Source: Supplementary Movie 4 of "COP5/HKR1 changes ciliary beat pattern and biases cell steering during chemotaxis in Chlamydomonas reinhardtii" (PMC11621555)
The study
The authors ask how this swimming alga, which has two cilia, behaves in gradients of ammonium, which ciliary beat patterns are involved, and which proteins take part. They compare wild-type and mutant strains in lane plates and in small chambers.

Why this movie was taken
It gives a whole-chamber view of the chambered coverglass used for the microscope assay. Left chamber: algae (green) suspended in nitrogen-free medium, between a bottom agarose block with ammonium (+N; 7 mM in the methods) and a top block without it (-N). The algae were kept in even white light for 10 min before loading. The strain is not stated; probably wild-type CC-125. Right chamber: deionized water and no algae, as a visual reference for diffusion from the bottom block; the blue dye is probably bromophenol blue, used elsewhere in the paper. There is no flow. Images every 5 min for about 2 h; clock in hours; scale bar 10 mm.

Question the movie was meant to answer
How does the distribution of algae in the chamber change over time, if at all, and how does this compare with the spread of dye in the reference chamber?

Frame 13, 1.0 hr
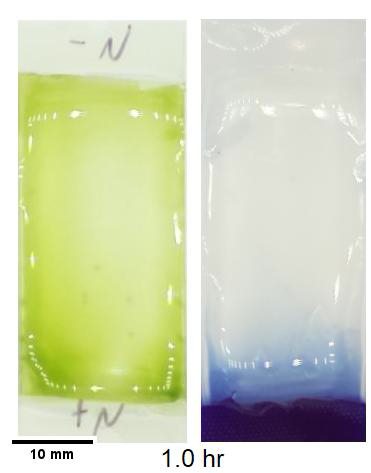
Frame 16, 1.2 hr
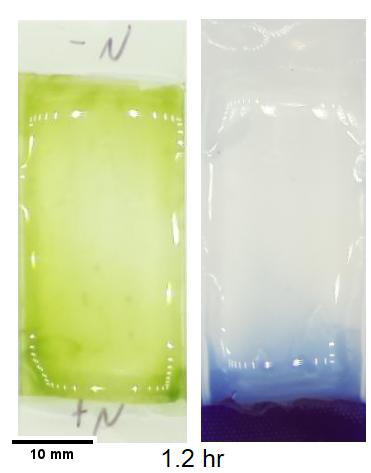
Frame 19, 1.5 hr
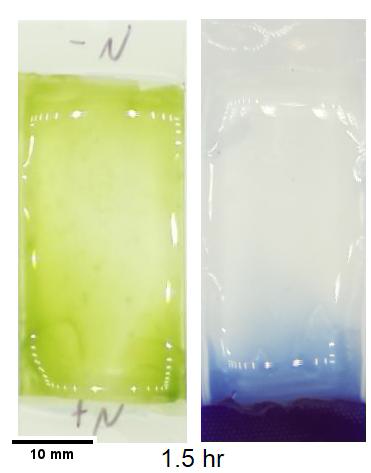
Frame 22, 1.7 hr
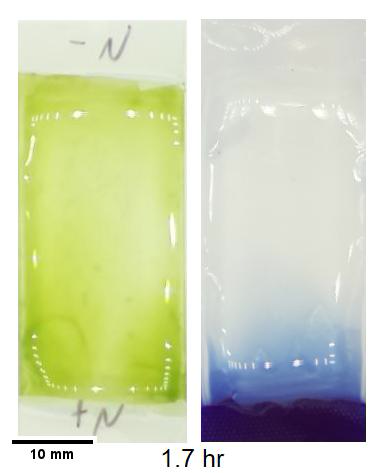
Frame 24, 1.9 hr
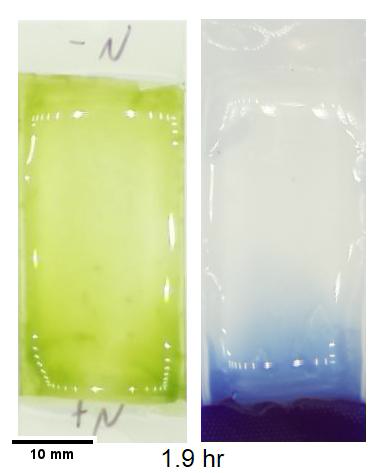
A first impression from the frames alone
A narrow filament of cells leaves the wall, curls into a loop, recurs for about half an hour, then returns to a straight streak. Seen: a dark knot on the wall at frame 14 is followed by an inward streak (15), a curl (16), a wide arc (17), changing hooks or loops (18-23) and a short streak (24). No such structure appears in the cell-free reference. Established: swimming should blur a thin filament within minutes, and dense swimming suspensions can drive convection. Inference: a circulating cell near the corner keeps stretching cells from a wall source. With 5 min sampling it is unknown whether this is one slow structure or several quick ones, so the apparent streak-loop-streak cycle could be aliased.

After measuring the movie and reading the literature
Curling thread of algae near the ammonium corner
In one shallow dish of swimming green algae, a thin dark-green thread grew from the side wall near the ammonium block, bent into an arch, looked almost unchanged in four pictures spanning a quarter of an hour and then straightened; slow circulation of the water driven by the dense cells is the likeliest cause but was not tested.

What is untested comes first. No flow was measured and there is no side view, no dead- or paralysed-cell control and no chamber without ammonium, so the cause is inference. The case is one thread in one chamber.

What is seen is secure. Algae pool along the ammonium side, most heavily at the left corner (2). As the pool thins, a dark knot remains on the left wall (frame 14) and a thin thread grows from it, present in 10 of 10 frames from 15 to 24 (1, 12). Its contrast is 0.027-0.044 OD; none of 240 control paths, re-optimised with the same freedom, reached the observed value, and none of 100 in the same corner in frames 5-14 reached 0.027. The edge of the early pool did, once each in frames 3 and 4 (37). The colour is broadly algal, although the green-to-red ratio is high in 7 of 10 frames (28).

The sequence differs from the first reader's. The thread lengthens from about 4 to 10 mm and arches, relocates, then looks nearly unchanged in four of four samples over 15 min, frames 19-22, moving 0.15-0.27 mm between frames before it shortens and straightens (12). A check without tracing agrees: corner correlation is 0.74-0.78 in those intervals, against 0.07-0.24 in the three before and 0.20-0.28 in the two after. Correlations of 0.54-0.57 earlier, and in thread-free background, mean that only the change is informative (37). This is one held arch rather than a recurring loop; events faster than 5 min are unseen.

Old tracks keep no residual contrast once the thread moves, while several fixed spots stay put (28), so attached cells are unlikely. Typical swimming diffusivities, assumed here, would blur a free thread within seconds (28). Continual supply and focusing is therefore inferred, unless the thread is an inert strand.

The likeliest cause is ordinary bioconvection: C. reinhardtii plumes begin at compartment edges in layers about 1 mm deep (25), and wall accumulations drive rolls (26). Evaporation flow (32) and a wall-anchored strand remain open. A faint streak at the opposite corner (10, 41), which I first took for a partner, failed a before-after test: earlier frames matched or exceeded it in 12 of 72 comparisons (37). It no longer supports a symmetric circulation.

The other two movies show no wall (6, 7), so repetition cannot be tested. The source paper's six figures and the text and supplement passages examined do not mention it (13, 15, 16, 20-22, 36, 38-40). Its single-cell data, taken at 60-70 s, are unaffected. The remaining novelty is one descriptive case, of modest interest.

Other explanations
1. Evaporation or surface-tension flow in an open layer carries cells out of the meniscus (about 18% as sole driver). For: glints creep (11); PMC12806025 notes that open chambers may have evaporation flows that disrupt patterns (32). Against: no arch in the water and dye chamber (8), weak because nothing there marks flow away from the dye. Whether the algae chamber was lidded is not stated in what I read.

2. Mucilage, clump strand or surface film anchored at the wall (about 12%, raised since the opposite streak no longer counts against it). For: rooted, narrow, nearly still for 4 samples. Against: visible length goes 4 to 10 to 5 mm and it shifts 1.7 mm in the last interval (12), but a strand seen partly or swinging could do this.

3. Cells stuck on glass along the arc (under 3%). For: four similar samples. Against: 5 of 5 arch paths from frames 19-23 leave no residue in frame 24 (28).

4. Optical or compression artefact (under 2%). Against: 0 of 240 re-traced nulls (37); frames not duplicated (12).

5. Chemotaxis alone. Against: the arch first rises away from the block. It could supply the dense corner; uneven loading and light direction could too. Not separated here.

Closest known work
Nearest: PMC11789023 (opened at passages, 25). Same: C. reinhardtii bioconvection in layers about 1 mm deep, plumes starting at the compartment edges, gyrotactic gathering in downwelling, quasi-steady. Differs: sealed, anaerobic, red light, 8e7 cells per ml, many plumes, no chemical source.

PMC13014229 (opened at passages, 26). Same: C. reinhardtii pooled at a side wall drives convection rolls, with beads recirculating for up to 1 h. Differs: phototaxis pools the cells, closed 310 um chamber, no curling thread in the passages read.

PMC12806025 (opened at passages, 32). Same: chemotaxis plus gravity gives plumes; open chambers may add evaporation flow. Differs: bacteria, sealed, hexagonal lattice.

PMC10063821 (opened at passages, 35). Euglena localized pattern stable over 1 h under constant light; spots.

Abstract only: PMC7419309, PMC4823988 (17-19).

Left as new: only the description of one isolated, wall-rooted arch near an ammonium block. Not found in 10 searches, which is weak evidence of absence since they match titles and abstracts.

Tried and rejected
Mirrored streak as a second plume: claimed in my first draft, now withdrawn; same-place paths in frames 6-17 matched or exceeded it in 12 of 72 tests (37). Recurring loop: replaced by one held arch, from tracing (12) and a trace-free correlation (37). Stuck cells: no residue (28). Duplicate frames: rejected (2, 12). First automatic trace of frame 17 followed glints (9); redone with waypoints (12). Fixed-path nulls (9) were biased because only the observed path was optimised; replaced by re-optimised nulls (37). Blanket ridge thresholds and the dye-chamber ridge score were uninformative (5). Flow speed not estimated: nothing is traceable at 5 min.

